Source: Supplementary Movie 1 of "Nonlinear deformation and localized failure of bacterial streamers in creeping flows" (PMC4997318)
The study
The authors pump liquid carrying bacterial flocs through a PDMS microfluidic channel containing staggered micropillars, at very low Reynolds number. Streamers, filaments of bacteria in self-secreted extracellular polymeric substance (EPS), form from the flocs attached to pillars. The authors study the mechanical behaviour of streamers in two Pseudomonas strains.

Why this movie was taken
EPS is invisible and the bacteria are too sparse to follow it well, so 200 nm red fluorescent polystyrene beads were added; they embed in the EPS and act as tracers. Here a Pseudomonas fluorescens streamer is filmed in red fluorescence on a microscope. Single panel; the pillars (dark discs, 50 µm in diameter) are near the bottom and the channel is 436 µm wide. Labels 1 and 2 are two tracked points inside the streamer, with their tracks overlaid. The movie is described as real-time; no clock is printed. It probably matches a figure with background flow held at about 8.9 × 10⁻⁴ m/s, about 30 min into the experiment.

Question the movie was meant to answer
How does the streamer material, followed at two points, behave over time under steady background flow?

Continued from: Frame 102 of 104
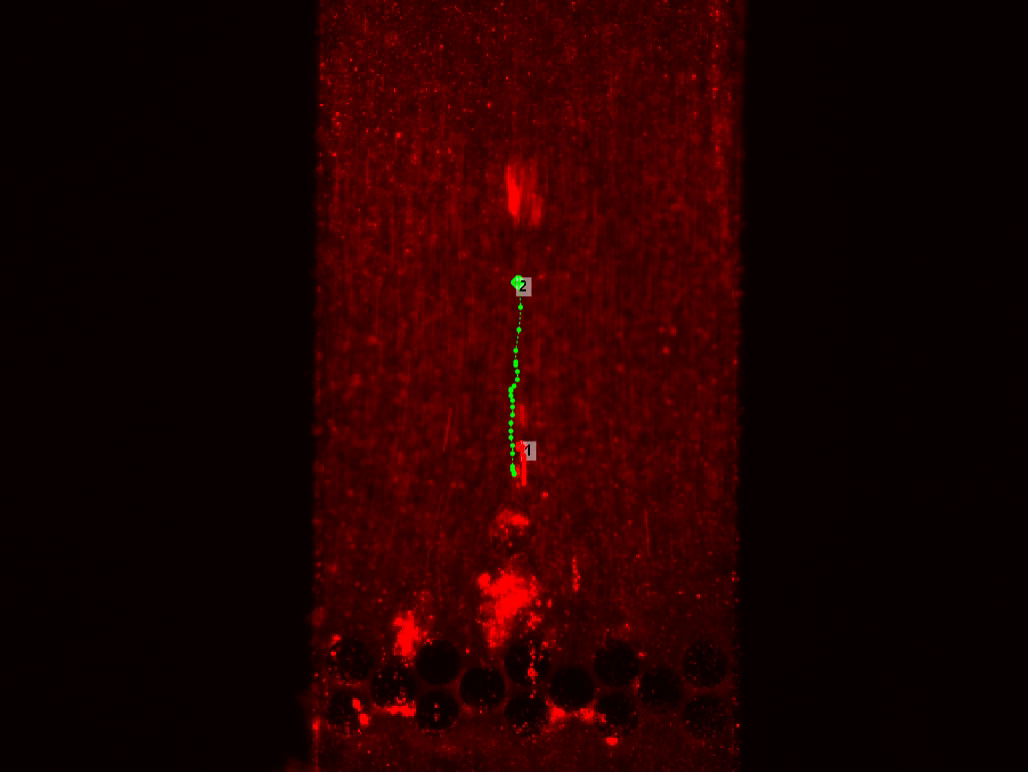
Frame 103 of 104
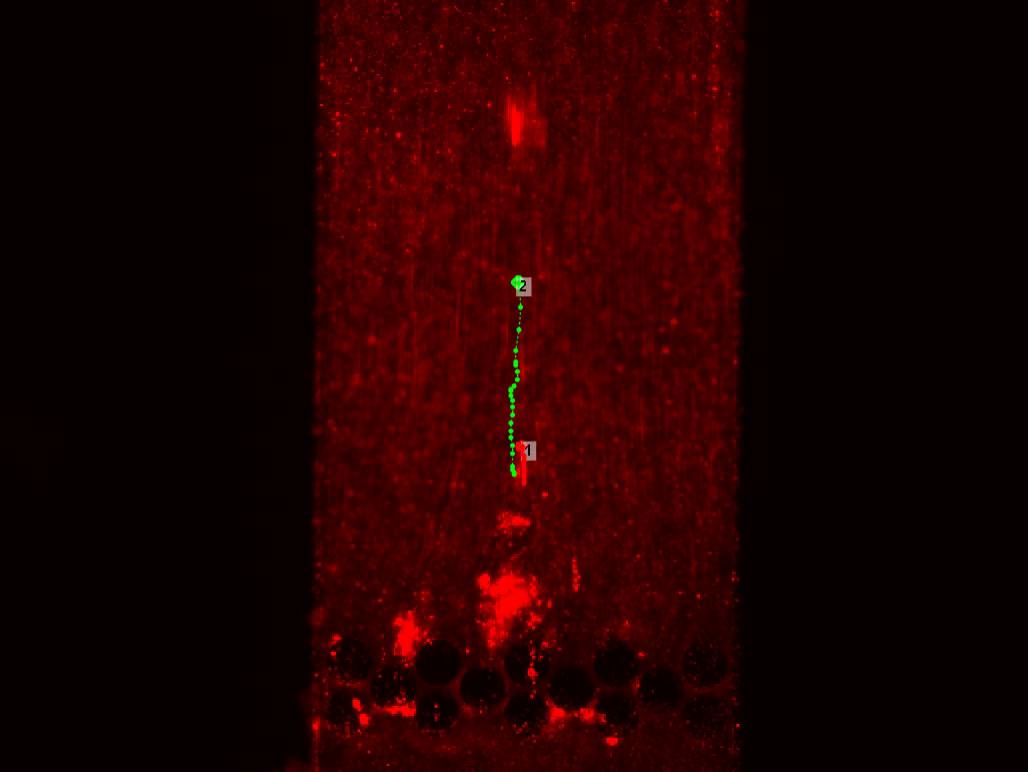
The streamer's distal patch is now probably free, leaving as a cohesive EPS fragment. Its core and leading edge advance about 70 to 75 µm in this frame, up from 45 to 50, and the paler flank gains perhaps slightly more. That is well into the range of free particles, as expected if little tether remains. Its smear is no longer than before, however, so part of the larger step may be a longer interval between frames, and no single free particle can be followed to check.

The beads stay together, so the fragment holds internally although the strand behind it failed. A faint haze trails the core, perhaps drawn-out matrix or only blur. The faint cluster beyond point 1 can no longer be made out, as expected if it was carried off.

Nearer the pillars, the bead cluster retreats about another micrometre toward the root and looks sparser and flatter. Its retraction over two frames fits a stump relaxing elastically after losing its load; tilt or focus could change its shape as well. The root and captured floc remain anchored.

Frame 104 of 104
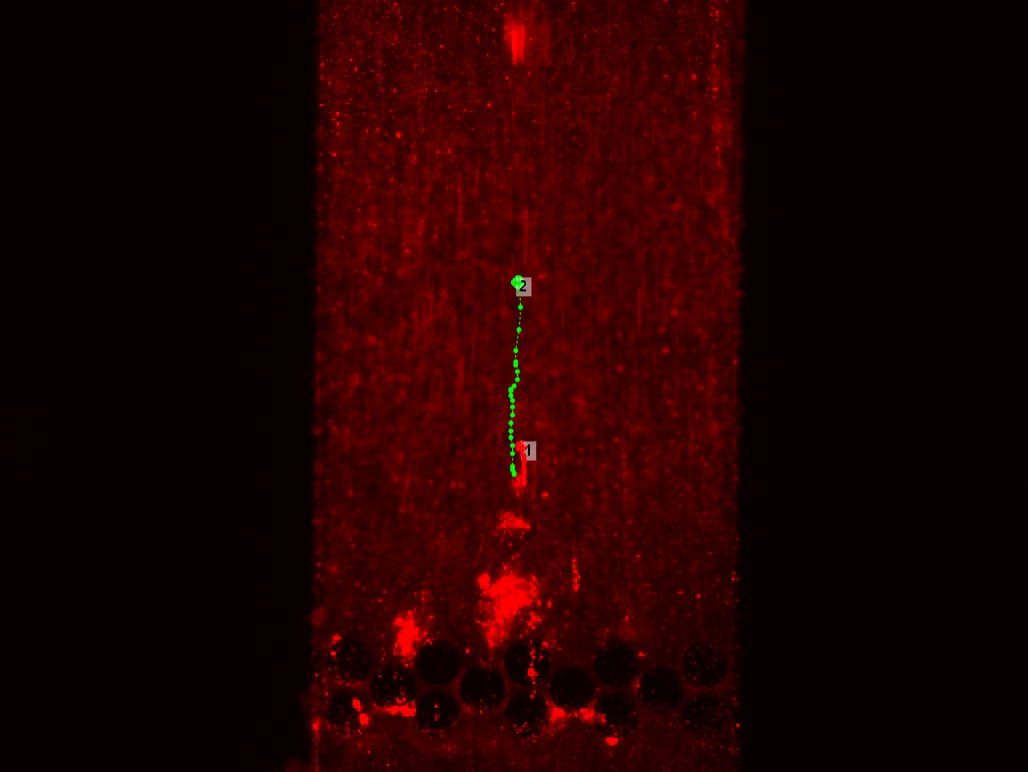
The streamer has very probably failed in its distal strand, and the lost patch is now drifting off as a cohesive EPS fragment. It advances another 80 to 85 µm, after 70 to 75 µm, without lateral spread and with a smear no longer than before. That speed sits within the free-particle range, as expected when drag no longer works against a tether, although an uneven frame interval could inflate the step.

The stump recoils. The nearer bead cluster retreats about 2 µm more, roughly 5 µm in three frames, which undoes the pull it took during the final yielding, while the root and captured floc hold. A diffuse bead patch newly appears near the start of point 1's track. It is probably the broken end of the strand drawing back toward the pillars, though strand turning into focus or a passing floc could look the same in one frame.

Over the whole movie, under apparently steady flow, the matrix crept, stretched in bursts, held its extension under load, then yielded ever faster until it parted. The few micrometres recovered at the stump are small beside the roughly 160 µm gained between the points. This fits viscoelastic creep ending in local failure, with slipping and breaking crosslinks the probable cause and a small elastic part released at the break.

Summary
*Pseudomonas fluorescens* flocs held on the pillars anchor a streamer of cells and EPS. At negligible inertia, viscous drag loads this soft matrix, which must carry the force back to the root. No clock is printed, so times are frames. In the first five frames the whole streamer, root included, shifted about 4 µm; it then changed little until about frame 42, when a floc lodged on the upstream edge of the root and the strand stepped a few micrometres downstream. By frame 49 the strand between points 1 and 2 was lengthening quickly, continuing at about 8 µm per frame to frame 53. A second floc lodged on the root's flank at about frame 54. Extension then slowed to about 0.5–2 µm per frame over frames 57–96, without recoil, and around frames 79–81 the root itself slipped about 2 µm. From frame 97 yielding sped up again, to 11, 21, 23 and then 25 µm per frame at point 2, and the bead cluster nearer the pillars was pulled about 4 µm downstream. Around frame 102 that cluster began to spring back, by about 5 µm in three frames, as the distal patch left as a cohesive fragment at free-particle speeds while the root held. EPS crosslinks slipping, then breaking, would explain this sequence, but they are not visible.

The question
The movie answers it clearly in kinematic terms and only partly in mechanism. Under apparently steady flow, the two points separated unevenly from about frame 46 until tracking ended, from about 10 µm to 170 µm along the flow, mostly because point 2 moved about 195 µm while point 1 moved about 40 µm. The material therefore crept like a viscoelastic fluid, kept its extension under load, and finally yielded locally at an accelerating rate. Frames 46–53 show the first burst, 57–96 the slow creep, 97–100 the final acceleration, and 101–104 the probable break and recoil of the stump. The recoil is a few micrometres against roughly 160 µm of separation, so most of the deformation was probably not elastic, although the strand between the points could not be followed after the break. In earlier work with this species and this kind of device, young streamers also showed recoverable strain first and viscous creep later (PMC4538384). Untagged EPS hides the break itself, load was not measured, and uneven frame intervals may distort the last speeds.

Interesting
1. Flocs arriving at the root may trigger yielding. A floc lodges on its upstream edge at frame 42, the strand steps downstream at once, and rapid stretching follows within about five frames. But the second capture, at about frame 54, is followed by slowing, and no clump is seen arriving before the final failure. Confidence is low. Switching to floc-free liquid, or filming differently labelled flocs in three dimensions, would test it.

2. Most strain concentrates in one distal section, while the root and nearer cluster shift by only a few micrometres. That section may have less EPS, fewer crosslinks or a smaller cross-section. I am confident of the localisation, not its cause. EPS stains, and DNase or polysaccharide-degrading enzymes, could test it.

3. The final failure seems to proceed strand by strand. At frame 97 the trailing flank of the patch leaps about 40 µm while its front moves about 15 µm, and the nearer cluster is pulled harder, as if one strand broke and another took up its load. Confidence is moderate, because the strands are untagged and the patch may also have turned. Faster filming with stained EPS would test it.

4. The fragment stays compact as it leaves, so streamer failure might seed new sites downstream. Cohesion is clear over the few frames seen; reattachment is a guess. Tracking fragments into a second pillar array with viability staining would test it.

